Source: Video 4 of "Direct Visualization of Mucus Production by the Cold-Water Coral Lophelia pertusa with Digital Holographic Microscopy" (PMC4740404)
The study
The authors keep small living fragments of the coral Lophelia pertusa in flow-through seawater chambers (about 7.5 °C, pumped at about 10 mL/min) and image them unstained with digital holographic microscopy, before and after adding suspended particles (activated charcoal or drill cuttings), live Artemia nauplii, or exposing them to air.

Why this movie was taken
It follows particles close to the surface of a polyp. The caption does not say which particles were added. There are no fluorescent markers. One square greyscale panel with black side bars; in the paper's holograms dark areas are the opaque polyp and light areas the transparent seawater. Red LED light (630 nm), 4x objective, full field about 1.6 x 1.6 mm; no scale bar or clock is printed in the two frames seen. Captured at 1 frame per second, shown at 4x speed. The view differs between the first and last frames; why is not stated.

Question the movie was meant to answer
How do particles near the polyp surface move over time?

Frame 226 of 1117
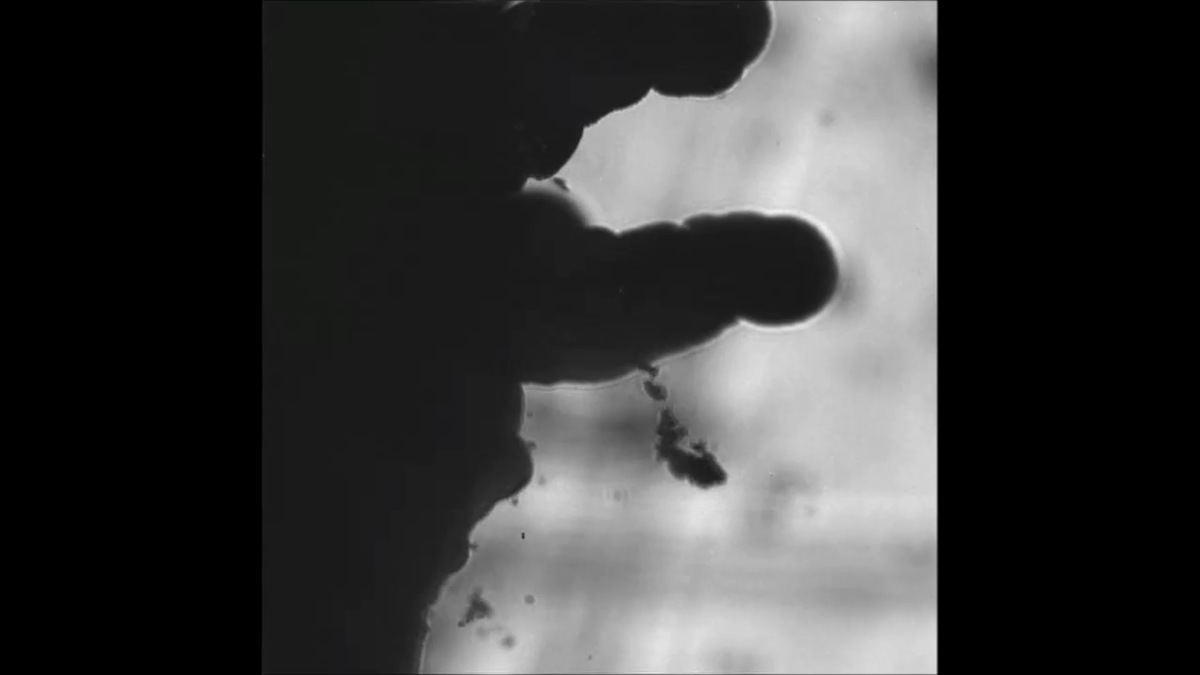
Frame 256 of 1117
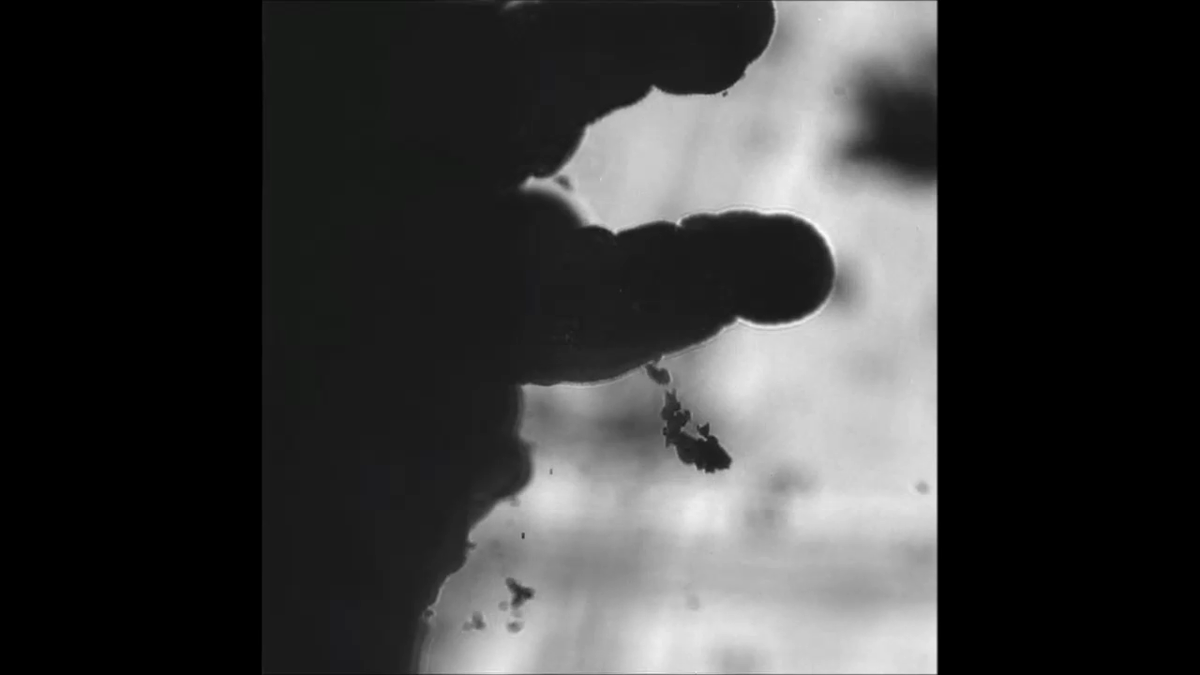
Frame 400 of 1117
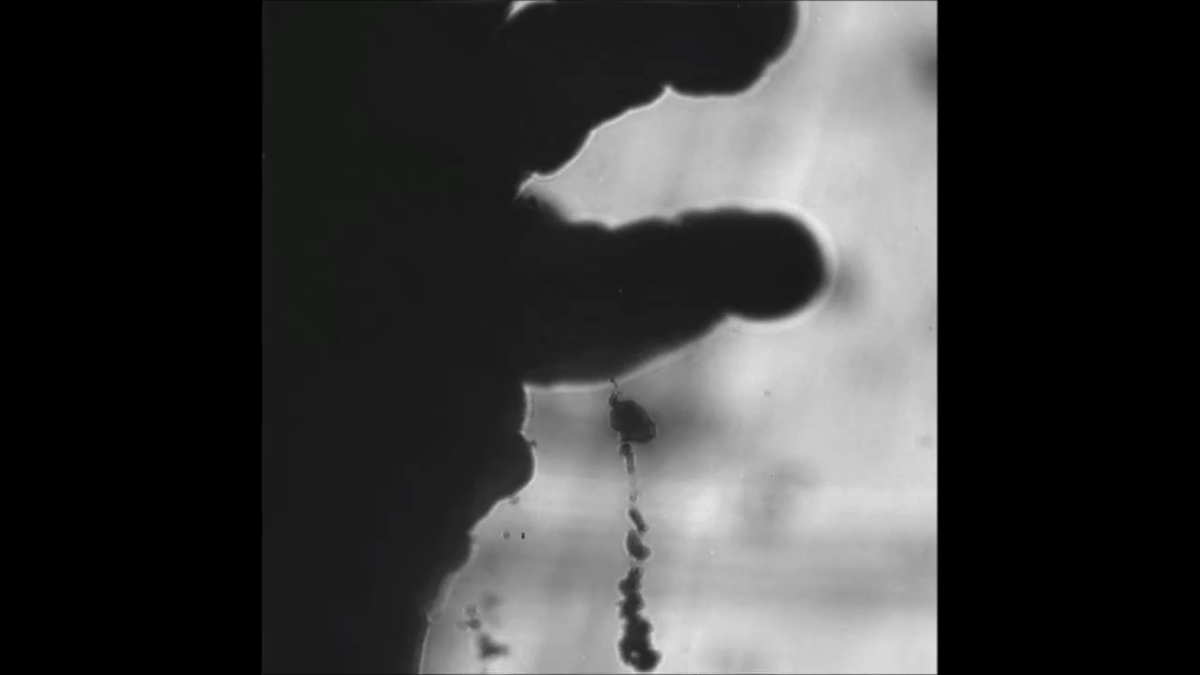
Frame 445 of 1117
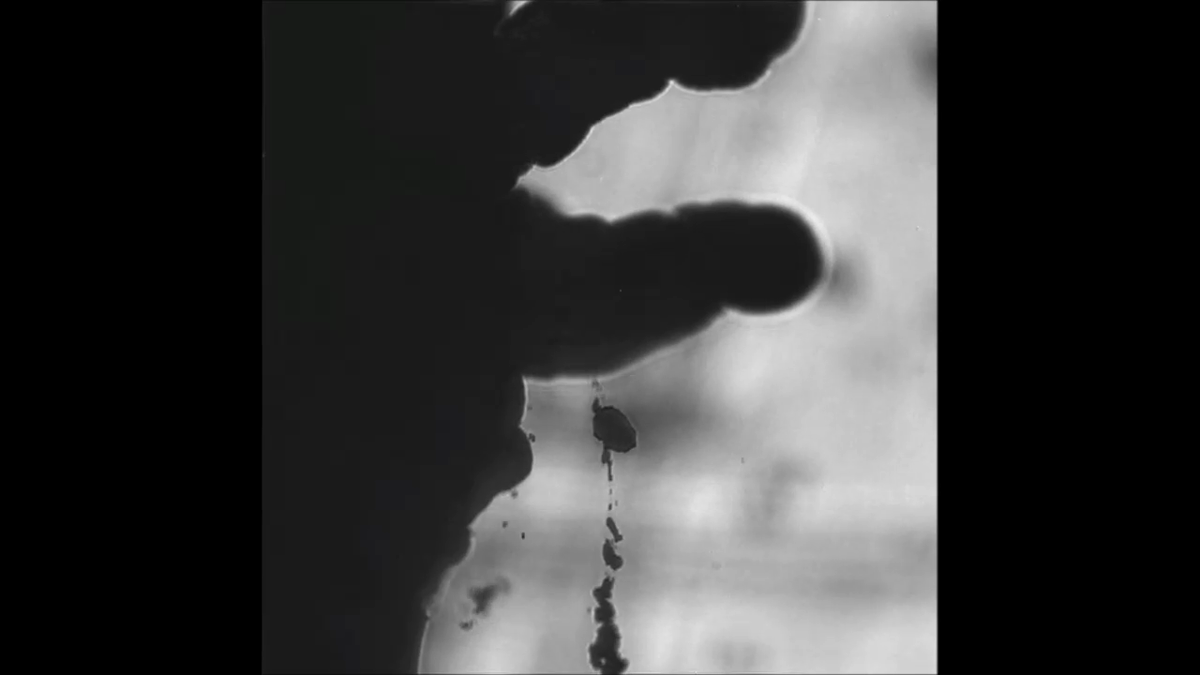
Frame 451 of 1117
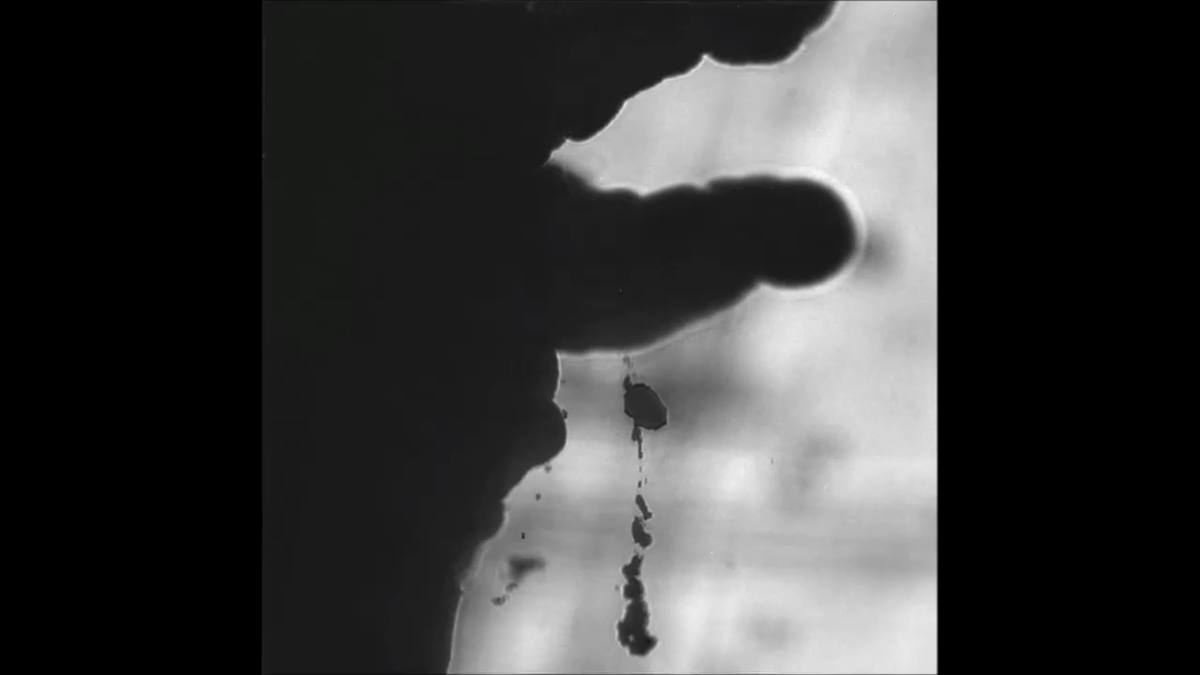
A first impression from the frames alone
One loose aggregate appears to retrace a closed orbit beside the wall about every half minute. Seen in frames: corrected for the stage shifts, the aggregate is closest to the tentacle near frames 254, 490 and 745 and farthest near 365 and 640. It is farthest from the wall near 290-320, 560 and 825. In each loop it travels outward near the tentacle, away from the tentacle on the seaward side, wallward at the far end, and back along the wall. By eye the first two loops are roughly 0.15 mm across, and the spacing of about 240-260 frames is about 33 s at 7.5 movie frames per capture. The notes describe curved paths and an eddy, but not a repeated orbit. Inference: a stable recirculation cell exists at the living surface, which would return water and particles to the same tissue many times. Established knowledge: on another coral, Porites lutea, near-tissue vortices of similar scale depended on beating cilia (PMC7200650). Whether cilia or pumped flow drive this one is not shown.

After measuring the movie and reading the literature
A particle clump circles repeatedly beside a coral
Beside one cold-water coral polyp, one clump of particles made about two and a half laps of a loop about 0.16 mm wide, at roughly 35 seconds per lap, before the path opened, in a movie the authors published to show circular motion there.

No test of cause was possible: there is no pump-off, arrested-cilia or dead-skeleton control, and depth was not measured. What follows is one clump beside one polyp in one of four movies.

In the bay between a tentacle and the body wall of this Lophelia polyp, a loose three-lobed clump of particles does go round repeatedly. After registering 149 captures to the tissue and checking the track on the images, it made 2.54 turns in 79 captures. The loop is about 0.16 mm across, a lap takes about 35 s (28-37), and the clump comes back to within about 14 um (median; worst 65 um). It is nearest the tentacle at frames 249, 489 and 743, close to the reader's values. The stage move did not make the loop: 1.23 turns came before it and 0.99 after it.

The turning is shared by the surroundings, though not cleanly. With the string and clump masked, 20 of 24 short tracks 120-300 um from the centre turn the same way, but only 10 of 20 nearer in. The long string descends, curls toward the wall and climbs beside it.

A "stable cell returning water to the same tissue many times" is too much. A probably identical clump started on a wider path, the laps opened after about two and a half, and the clump ended in the string mass. It stayed about 120 um or more from the wall outline at the captures measured. Grains near the wall crept at about 1.4 um/s before the clump passed near them in projection, out of focus, at about 30 um/s. So flow differs with depth or mucus held the grains.

The driver is open. Wall-side speed exceeds seaward speed before the path opens (19.7 against 14.0 um/s), which would suit a ciliated wall, but the last seaward pass ran at 24-27 um/s, so this is weak. Cilia remain likelier than pump or convection because of S3 and of Porites, where vortices of 200-500 um are lost when cilia are arrested.

The other movies are too short to show a lap. The source paper captions this movie as vortical movement and names vortices as a likely driver of mucus transport; Figs 1-4, 6 and 7 plot no paths. The addition is a period, a size, a lap count and an ending for one event: a real effect, already reported.

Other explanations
1. Pumped flow or thermal convection (7.5 C water in a 17 C room): about 30%. For: pump on, no control, and the paper itself says strings were moved by water turbulence as well as cilia. Against: only the weak wall-speed hint.
2. Invisible mucus tether swinging the clump: about 10% as main cause, about 50% as contributor. For: grains line up as a chain with it, and mucus is invisible in this imaging. Against: string and other grains turn the same way at larger radius (20 of 24).
3. Different clumps mistaken for one: about 3% within frames 197-841 (continuous but for five clipped captures; shape persists); about 15% for joining frames 1-85 to 175 onward.
4. Stage or registration artefact: below 1%; about one turn occurs on each side of the stage move.

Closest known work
PMC4740404 (opened, nearest): same movie and same claim of circular, vortex-like motion. Left as new: only the numbers for one clump (about 35 s, 0.16 mm, about 2.5 laps) and how it ended. PMC7200650 (opened by keyword): in Porites lutea, vortices of 200-500 um near tissue with active cilia, laminar flow with arrested cilia; similar scale, with the control missing here, but another species and pathlines, not laps of one clump. PMC13319206 (opened by keyword): black corals, ciliary flow toward the mouth and out to tentacles, vortices shaped by topography; another coral group. Shapiro et al. was not opened, only seen cited.

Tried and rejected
Stage artefact: rejected. Fixed closed orbit: rejected. Wall side fastest in every lap: withdrawn after a check. 23 of 24 tracks: replaced by the masked count 20 of 24, since the first count held pieces of one string. Grains fully stationary: corrected to about 1.4 um/s; my window centroid took in wall edge. Period estimates from the short-track linker (107-121 s) disagree with 35 s; they pool slow, dissimilar and string tracks, but also fit non-rigid, depth-dependent flow. First frame-difference scan ran out of memory, redone. Six searches found no report of one clump lapping in a coral eddy.

